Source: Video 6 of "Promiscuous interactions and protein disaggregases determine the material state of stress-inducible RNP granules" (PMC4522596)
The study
The authors ask whether P bodies and stress granules in living budding yeast and HeLa cells are more liquid-like or more solid-like, using fluorescence microscopy, biochemistry and 1,6-hexanediol, an aliphatic alcohol that interferes with weak hydrophobic interactions.

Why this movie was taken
It tests hexanediol on yeast stress granules. Budding yeast express Nrp1-GFP (green) from the endogenous promoter; Nrp1 is an RNA-binding protein used as a stress granule (SG) marker. Cells were kept 15 min in glucose-deficient medium before treatment. Left panel: 10% 1,6-hexanediol plus 10 µg/ml digitonin, which makes cells more permeable to hexanediol. Right panel: control, medium plus digitonin only. Widefield fluorescence; the methods describe deconvolved maximum intensity projections. Six frames: the first is labelled "before" (treatment), the last "12 min"; the exact interval is not stated. A scale bar is drawn, but its length is not given for this movie.

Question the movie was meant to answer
Does the Nrp1-GFP signal in stressed yeast change after hexanediol is added, compared with the control, and if so how and when?

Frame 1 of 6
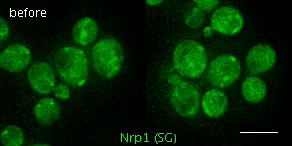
These budding yeast cells have gone 15 minutes without glucose, and their Nrp1 is still mostly dispersed through the cytoplasm, with only modest local assembly. Nrp1-GFP fills mother cells and small buds in both groups, while a few cells hold weak foci or patches, often near the cell edge, as in the central control cell. These are probably small or early stress granules, although a maximum projection can make uneven cytoplasm look like clustering. Dimmer zones within some cells are probably vacuoles, which exclude the protein.

In yeast generally, glucose loss shuts down translation initiation within minutes. mRNAs leave polysomes, and exposed RNA, initiation factors and RNA-binding proteins such as Nrp1 can gather into granules, commonly more slowly than P bodies form. Expression from the endogenous promoter keeps Nrp1 near its natural level, so overexpression is unlikely to drive assembly.

Hexanediol will test what holds these assemblies together. If weak hydrophobic contacts dominate, foci should disperse; a more solid assembly should resist. With so few foci at the start, loss will be hard to judge, and new foci could mean that starvation is progressing or that the alcohol itself stresses the cells. The digitonin-only control helps separate these.

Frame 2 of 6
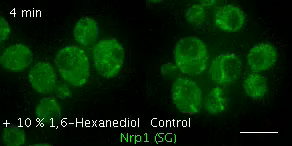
Four minutes after the additions, hexanediol has triggered no new Nrp1 granules, and the weak clustering in several treated cells has smoothed out. The patches in the cell above the central one and the streak in its left neighbour have lost contrast, while edge signal in the two largest cells is still recognisable. That could be partial dispersal: under the same treatment of starved yeast, another group saw Pab1 granules disappear within 2 minutes (PMC5014549). The image is also softer here, so the loss may be partly optical.

The larger change is in the controls, where Nrp1 is now less even. It is excluded from large rounded compartments, probably vacuoles, and concentrates beside them: a bright strip borders one in the central cell, and irregular patches line one side of the small cell below it. Starved yeast vacuoles swell from about 25% to 40% of cell volume (PMC4811765), which would squeeze cytoplasm into such strips, and some patches may be early stress granules. Control cells also shifted and look hazier, so a changed view could expose the same structures. Treated cells have dim zones too; the central one had its zone before treatment. Dimming in both groups fits bleaching better than Nrp1 loss.

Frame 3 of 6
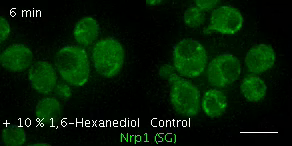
Nrp1 is becoming patchier in the starved controls, and the first local brightening with hexanediol appears in the cell above the central treated one. There Nrp1 gathers into an elongated patch reaching inward from the cell edge, which could be an early granule or cytoplasm pressed between vacuoles.

The large control cell left of centre has a compact spot beside its vacuole and a broader patch at its lower edge, both near places that were faintly bright before treatment. The small cell below the central one carries bright patches around a dim interior. These are better granule candidates than the strip in the central control cell, which has faded into a diffuse border within two minutes, so it was more likely vacuole-squeezed cytoplasm or a passing view of it. Control cells are still shifting, so each spot needs to persist.

In the central treated cell, Nrp1 again outlines sharply the dim, probably vacuolar zone it had before treatment, so vacuole exclusion is not peculiar to controls. Its edge signal remains, with the lower-margin patch clearer again, while the neighbouring large cell's patches have smoothed into a faint crescent. That could be partial dispersal by the alcohol, but bleaching or focus could do the same.

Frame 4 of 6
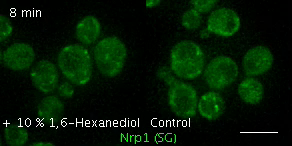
Nrp1 is concentrating into small foci in the hexanediol-treated cells, largely by strengthening at places that were already faintly bright. The large central treated cell's three main edge spots rise from about 1.4-1.7 to 2.0-2.2 times its typical cytoplasmic signal. The left neighbour's weak margin spot sharpens and others appear inside it, the large cell to the right has a small internal focus, and the cell above has a bright patch at its shoulder. The alcohol therefore does not block local assembly. If the foci last, either the contacts do not need weak hydrophobic interactions or Nrp1 is gathering again despite the drug. Continued starvation could drive this, or hexanediol could: with 10% hexanediol and digitonin, unstressed yeast form Pab1 granules within 10 minutes (PMC5014549).

The controls concentrate Nrp1 as well. The small lower cell has compact spots, equally strong at about 2.3 times its cytoplasm, but they sit on an arc around its dim interior, so they may be granules or squeezed cytoplasm. The spot in the large left cell persists, drawn out along the cell edge, and its lower patch remains, slightly weaker. The central cell's vacuole outline has blurred, probably through a change of focus or orientation, so single faint spots remain provisional.

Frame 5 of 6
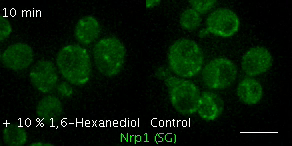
Nrp1 foci in the hexanediol-treated cells are lasting, which makes them better stress granule candidates than they were two minutes ago. The large right-hand treated cell keeps its internal focus, now sharper against the cytoplasm, and a second spot toward its lower edge has sharpened too. The central cell keeps its three main edge foci in place, the lower one still drawn out along the margin, and the cell above keeps its shoulder patch. The margin spot in the left neighbour is weaker but still visible. Persistence at 10 minutes in the alcohol suggests contacts that do not depend mainly on weak hydrophobic interactions, but it does not show whether starvation or hexanediol drove the assembly.

The controls hold foci of similar strength, so local assembly probably proceeds under starvation without the alcohol. The large left cell's upper edge spot has weakened while its lower-edge spot is now compact, and the cell below it has a bright patch on its outer side where signal was already raised before treatment. The small lower cell keeps compact spots, but mostly along a rim around its dim interior. The central cell's strip has returned beside its vacuole, so its earlier fading was probably a change of view, as suspected, rather than dispersal of Nrp1.

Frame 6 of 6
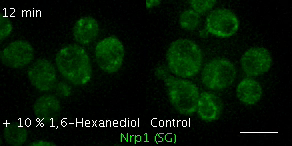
Nrp1 foci survive in the hexanediol-treated cells to the end, though only some look stable. The central treated cell keeps its edge foci, and the one at its lower margin now resolves into two adjoining spots, through either rearrangement or a changed view. The cell above it shows two clear foci near its top, where one was obvious before. In the right-hand cell the internal focus is gone while a spot near the lower edge remains; that cell's outline is smaller and changed, so it may have turned rather than dissolved the granule.

The controls also keep raised Nrp1 in place: the large left cell's lower-edge spot and the patch on the outer side of the cell below it are still there. In the small lower cell most signal forms a rim around the dim interior, with brighter spots still on it, so squeezed cytoplasm and granules cannot be separated. Treated spots look more discrete to the eye, but the brightest spot per cell averages about 1.9 times the cytoplasm in both groups, up from about 1.6 in both. The movie therefore gives no clear sign that the alcohol adds to assembly beyond the control. With few early foci, it argues against hexanediol blocking Nrp1 assembly more strongly than it shows mature granules resisting it.

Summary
Nrp1 is an RNA-binding protein that can join untranslated mRNA in stress granules when glucose loss shuts down translation. After 15 minutes of starvation it was still mostly dispersed, with only weak foci or edge patches. At 4 minutes the hexanediol-treated cells looked smoother, but edge signal in the two largest cells remained. One treated cell showed a bright patch at 6 minutes, and by 8 minutes several had foci. In the central treated cell these were three edge spots already faintly visible earlier, which strengthened in place and lasted to 12 minutes; in other cells some foci faded, moved or left view.

In controls, Nrp1 became uneven at 4 minutes, mainly as cytoplasm bordering probable vacuoles. The large left cell kept a lower-edge spot to the end, and the cell below it a side patch; the small lower cell's spots lay on a rim around a dim interior. Most Nrp1 stayed diffuse in both groups. Both dimmed to about half, consistent with bleaching, so the main change was modest redistribution.

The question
The movie answers this partly. Hexanediol caused no lasting dispersal of Nrp1 and no extra loss of signal: edge signal remained at 4 minutes, and foci were visible at 8, 10 and 12 minutes. The smoothing at 4 minutes may be a brief partial dispersal, or a softer image. Local contrast then rose about equally in both groups, so there is no clear sign that the alcohol promotes assembly. Because starting foci were sparse, the movie cannot firmly show that mature stress granules resist hexanediol. Nor does it show that the foci are solid, since neither exchange nor fusion was measured. In the paper's P-body movie, 5% hexanediol left some Lsm4 foci visible after 14 to 21 minutes before most were lost, while controls kept theirs; dose and conditions differ, but it suggests that 12 minutes may be a short test.

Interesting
1. Treated foci often lay at the cell edge, notably in the central cell, and several control spots did too. Nrp1 may assemble near the plasma membrane or cortical ER, or be crowded there by vacuoles. Confidence is low to moderate, because projection obscures depth. Three-dimensional imaging with membrane, ER and vacuole markers would test it.

2. Much of the patchiness, especially in controls, follows Nrp1-excluding compartments. Yeast vacuoles swell in acute glucose starvation, from about 25% to 40% of cell volume (PMC4811765), so squeezed cytoplasm could pass for granules. The central treated cell had such a zone before treatment, so it is not a control-only feature. Confidence is moderate for squeezing, low for any effect of hexanediol on vacuoles. A vacuolar membrane dye in immobilised cells, with and without hexanediol, would separate rims from granules.

3. Treated cells smoothed at 4 minutes and showed clearer foci by 8. Using the same treatment on starved yeast, others saw Pab1 granules vanish within 2 minutes and return by 10, and saw hexanediol alone induce them (PMC5014549); with 5% hexanediol for 10 minutes and no other stress, another group saw none induced (PMC10376917). Dispersal and re-formation could therefore look like resistance here. Confidence is low, because the first treated frame is at 4 minutes and controls changed too. Imaging every 15 seconds from addition, counting foci in many cells with and without glucose, and adding cycloheximide, which traps mRNA on polysomes, would distinguish them.

